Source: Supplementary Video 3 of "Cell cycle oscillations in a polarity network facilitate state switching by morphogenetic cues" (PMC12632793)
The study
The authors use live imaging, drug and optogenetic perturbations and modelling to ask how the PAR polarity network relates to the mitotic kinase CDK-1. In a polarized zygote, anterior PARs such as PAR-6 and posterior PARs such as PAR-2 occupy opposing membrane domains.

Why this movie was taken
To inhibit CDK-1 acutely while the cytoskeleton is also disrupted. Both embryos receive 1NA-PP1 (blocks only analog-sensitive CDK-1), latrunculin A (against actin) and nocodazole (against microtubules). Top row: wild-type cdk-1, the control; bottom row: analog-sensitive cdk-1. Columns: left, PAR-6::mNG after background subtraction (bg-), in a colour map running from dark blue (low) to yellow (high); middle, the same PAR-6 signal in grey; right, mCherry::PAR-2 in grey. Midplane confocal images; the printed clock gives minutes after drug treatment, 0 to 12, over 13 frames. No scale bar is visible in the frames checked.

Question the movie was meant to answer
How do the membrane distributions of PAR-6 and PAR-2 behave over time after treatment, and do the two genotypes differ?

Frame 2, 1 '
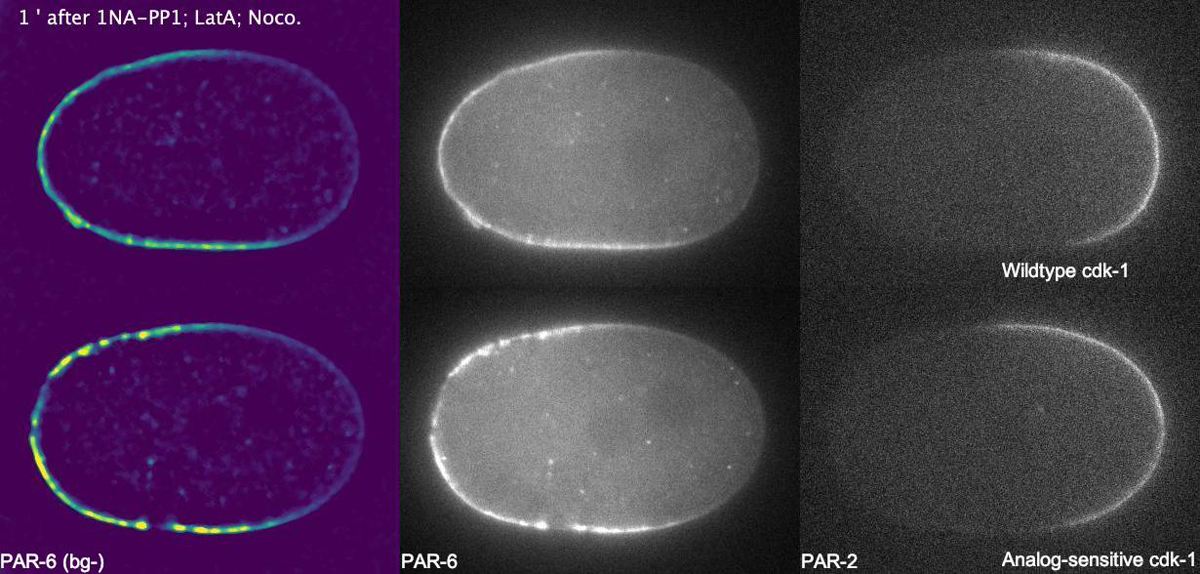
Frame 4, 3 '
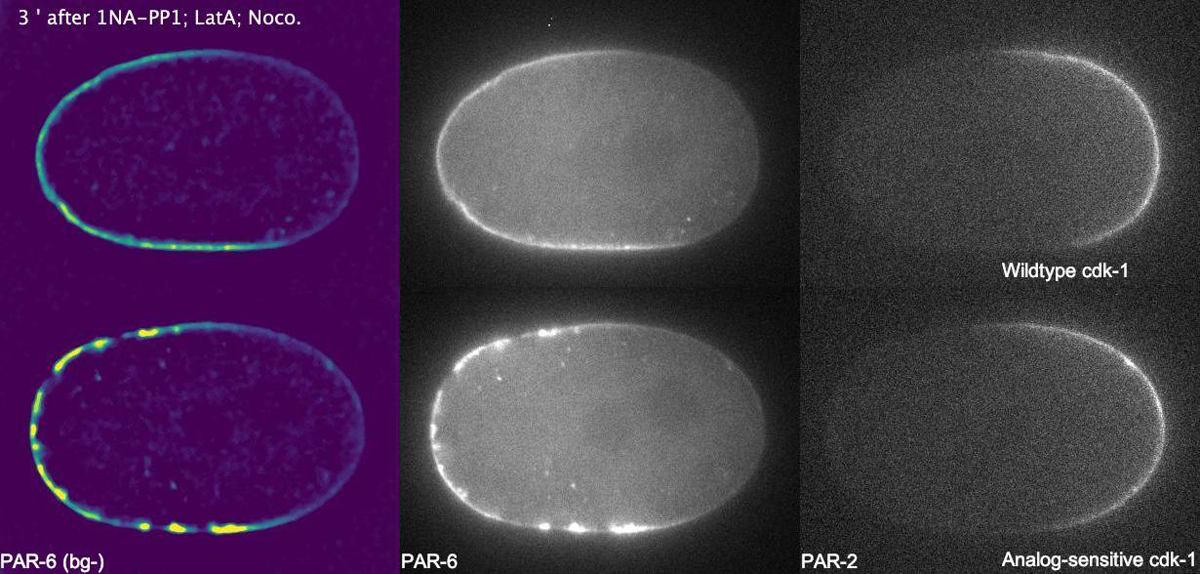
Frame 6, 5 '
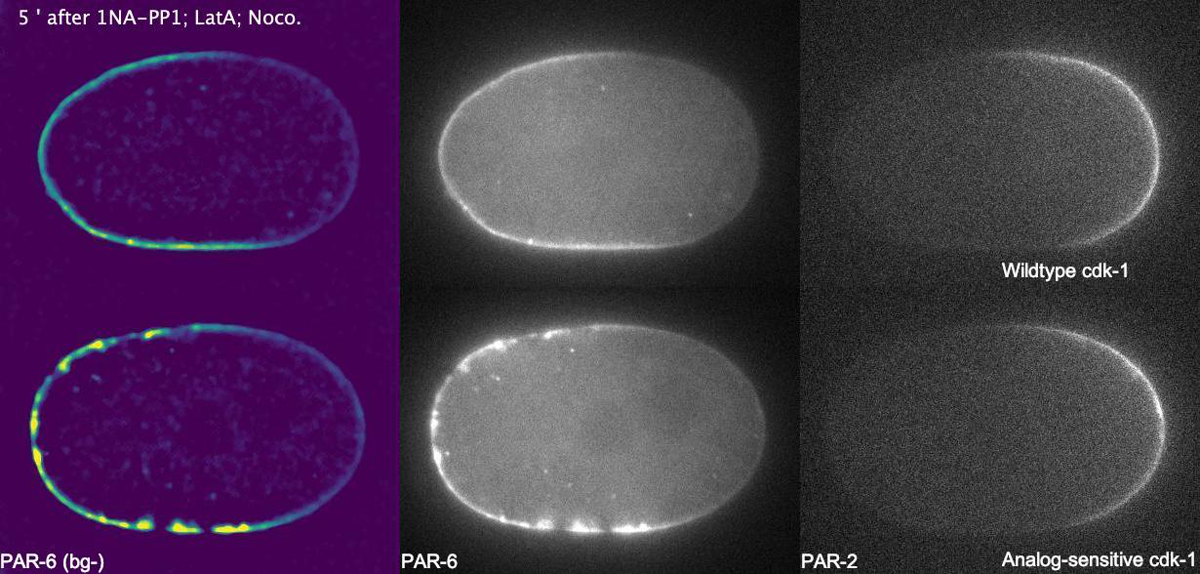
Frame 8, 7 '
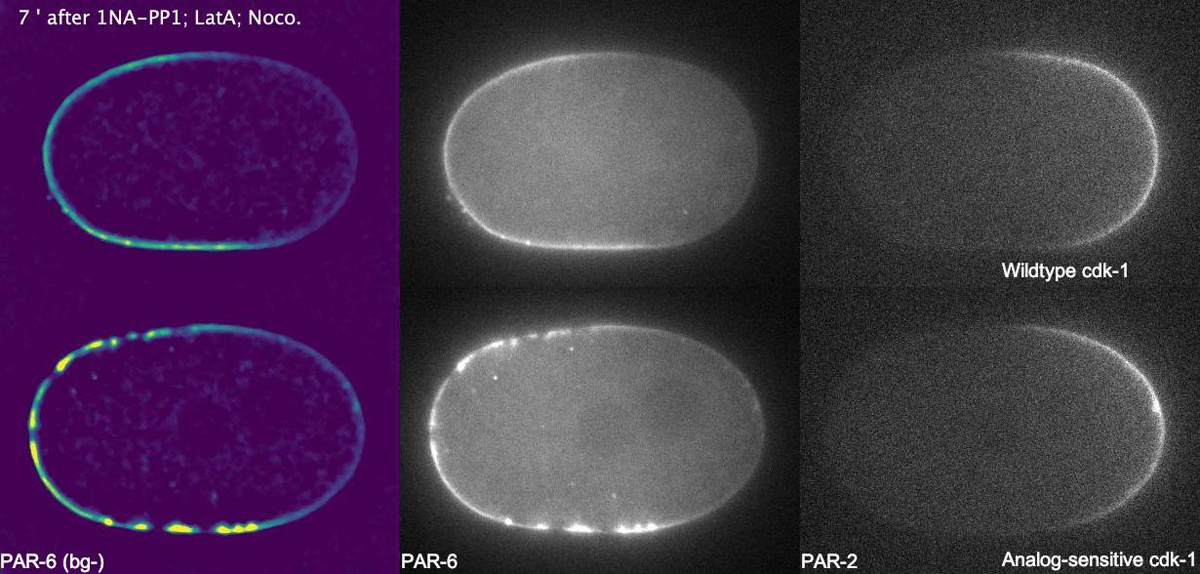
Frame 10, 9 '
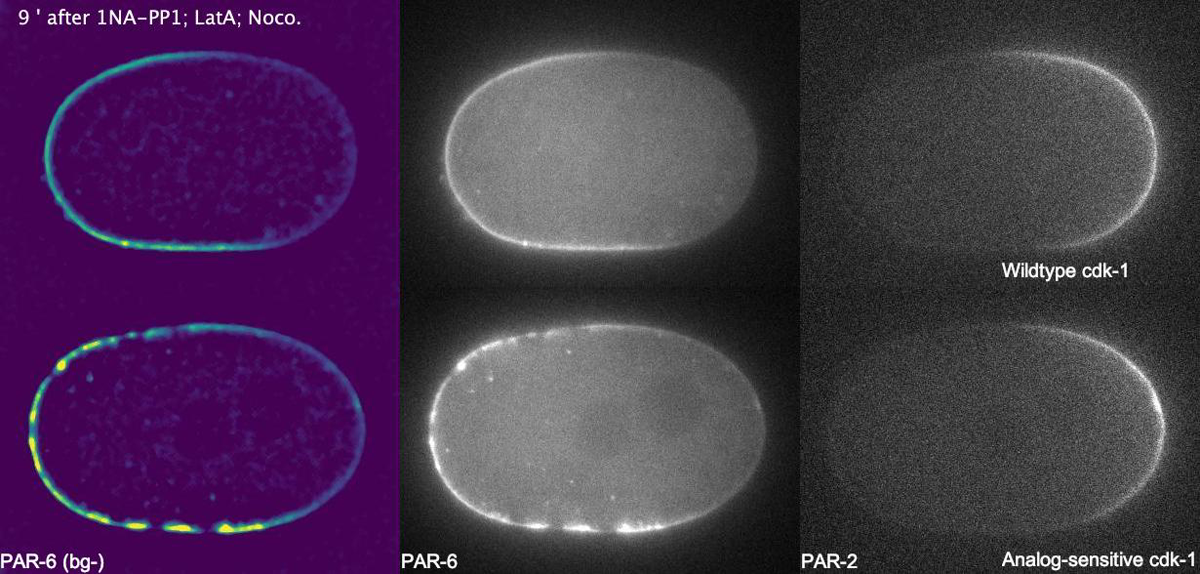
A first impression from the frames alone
PAR-6 clusters coarsen within about 3 minutes, then stop coarsening and stay in place while changing shape. Frames: a patchy band becomes separated clusters by 3 minutes. The main flank assemblies then keep nearly the same positions to 12 minutes while splitting into beads, compacting or joining into longer stretches. Latrunculin and nocodazole are present, so cortical flow is an unlikely driver. Inference: simple coarsening should continue toward fewer, larger clusters, so an arrest at several clusters suggests slow diffusion, a size limit, or anchoring to something other than actin.

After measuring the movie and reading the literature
PAR-6 patches separate early; main gaps persist
In the one worm egg shown with the mitotic kinase CDK-1 blocked and the cytoskeleton drugged, the front-side polarity protein PAR-6 splits within about three minutes into patches with cleared gaps, and four of six tracked gaps then stay nearly in place, while patch number and size show no clear change.

Coarsening, the first reader's main word, failed its test. The CDK-1-inhibited embryo has eight bright PAR-6 patches at the first frame and seven to eleven later, without a sustained trend in length at five thresholds or in correlation width. With no initial coarsening, there is no arrest to explain. The tests that would settle mechanism (PAR-3, actin, recovery after bleaching, a cortical view, a second embryo) cannot be run on these files.

What is seen, in one embryo against one control, is separation. Both begin patchy. The control smooths, its variation along the membrane falling from 0.103 to 0.074; in the inhibited embryo it rises from 0.111 to 0.184 by frame 4 and stays flat, as gaps between patches empty. Four of six tracked gaps, on both flanks, then keep position within about ten pixels to the end. The other two refill or drift, near the pole and on the lower anterior side. The whole profile correlates only 0.27-0.47 with frame 4, so the finer pattern shifts or remodels while the main gaps persist. Mean membrane signal does not rise, so redistribution is more likely than net gain, though clipped peaks prevent a mass balance. Movement or a plane shift may contribute before frame 4.

The best explanation is ordinary and inferred. PLK-1 normally disperses PAR-3 clusters as the egg enters mitosis, and PAR-3 is needed for anterior PAR clustering. CDK-1 is reported to activate PLK-1 (title only). The one PLK-1-inhibited embryo in Fig. S5, given the same cytoskeletal drugs, shows bright anterior PAR-6 patches at 12 minutes, and its companion conditions look smoother. PAR-3 clusters diffuse very slowly and exchange subunits, which could let patches stay while their outlines change. Against this, the embryo printed in Fig. 2a, CDK-1-inhibited with cytoskeleton intact, has a fairly continuous band. CDK-1 loss alone may therefore not suffice, and torn or residual actin remains the main rival, weakened because the control receives the same drugs.

The paper prints the first and last frames of this pair in Fig. 2c, but the caption and passages read deal with posterior invasion, and the plot shows only asymmetry. The nearest known work is the PLK-1 review; fly Par-islands that round up on actin loss are a looser parallel. What remains new is small: a time course of PAR-6 separation with persistent flank gaps when CDK-1 is inhibited under cytoskeletal drugs, n = 1. The unshown embryos of Fig. 2d (n = 7 in all) would test it directly.

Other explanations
1. Residual actin or cortex fragments tear or anchor the band (about 0.2). For: rearrangement is fastest in frames 1-4, as LatA takes hold; LatA is 0.5 uM; the printed embryo without LatA has a fairly continuous band. Against: the control gets the same drugs and smooths, as do the DMSO and alisertib embryos of Fig. S5. Untested, since actin is not imaged; a CDK-1-low cortex may respond differently.
2. CDC-42-dependent patches or membrane folds (about 0.1). For: some patches look thick and protrude inward. Against: nothing specific; no membrane or CDC-42 marker, so untested.
3. Coarsening arrested by a size limit (about 0.05). For: constant patch number. Against: no initial coarsening was measured; the plk-1as embryo shows larger bright patches.
4. Focus, plane or display artefact (about 0.05 for the whole effect). It may contribute before frame 4 (consecutive zero-lag correlations 0.21-0.39). It is unlikely to make four gaps that persist on both flanks.

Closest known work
Nearest: PMC7859328 (opened), review: PLK-1 phosphorylates PAR-3 and disperses aPAR clusters at maintenance. Same: low mitotic-kinase activity should favour clusters. Left as new: patches under CDK-1 inhibition plus cytoskeletal drugs, with a time course and persistent gaps, in one embryo.
PMC11383301 (opened): PAR-3 oligomers shrink to a plateau at maintenance; sub-diffusive, with subunit exchange. Differs: smaller oligomers, no CDK-1 inhibition.
PMC10238861 (opened): PAR-3 clusters diffuse very slowly. Differs: establishment phase, with flow.
PMC5563072 (opened): PAR-3-dependent PAR-6/PKC-3 assemblies; clustering reduced at maintenance, attributed to PLK-1 (citing Dickinson 2017, not opened).
PMC6555595 (opened): fly S2 Par-islands fuse and split, and round up in latrunculin B. Differs: Par3 overexpression, mobile islands.
PMC6584329 (opened): PAR-6 loading and PAR-3 clusters after AIR-1/PLK-1 loss.
PMC4319824 (opened by keyword, no match; abstract opening only): CDK-1 and B cyclins promote PAR-6 stabilization.
PMC11216751 (abstract opening only): analog-sensitive CDK1 in fly, and a CDK1 site on PAR-3.

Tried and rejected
Coarsening: patch count and length at five thresholds, autocorrelation width and mean wavelength gave no trend. Zero-lag correlation of the whole profile gave a weak result for persistence (0.27-0.47 with frame 4); shift-compensated windows and gap tracks show persistence confined mainly to the flanks. Some early best shifts hit the 15 px search limit, so displacements before frame 5 are not interpreted. Control correlations are lower but so is its contrast, so they are not used as evidence of mobility. Peak brightness was rejected as cluster mass because of clipping. The 136 px patch at frame 13 was rejected as fusion: mean length is 11 px at threshold 205. PAR-1 and CHIN-1 movies cannot test repetition.

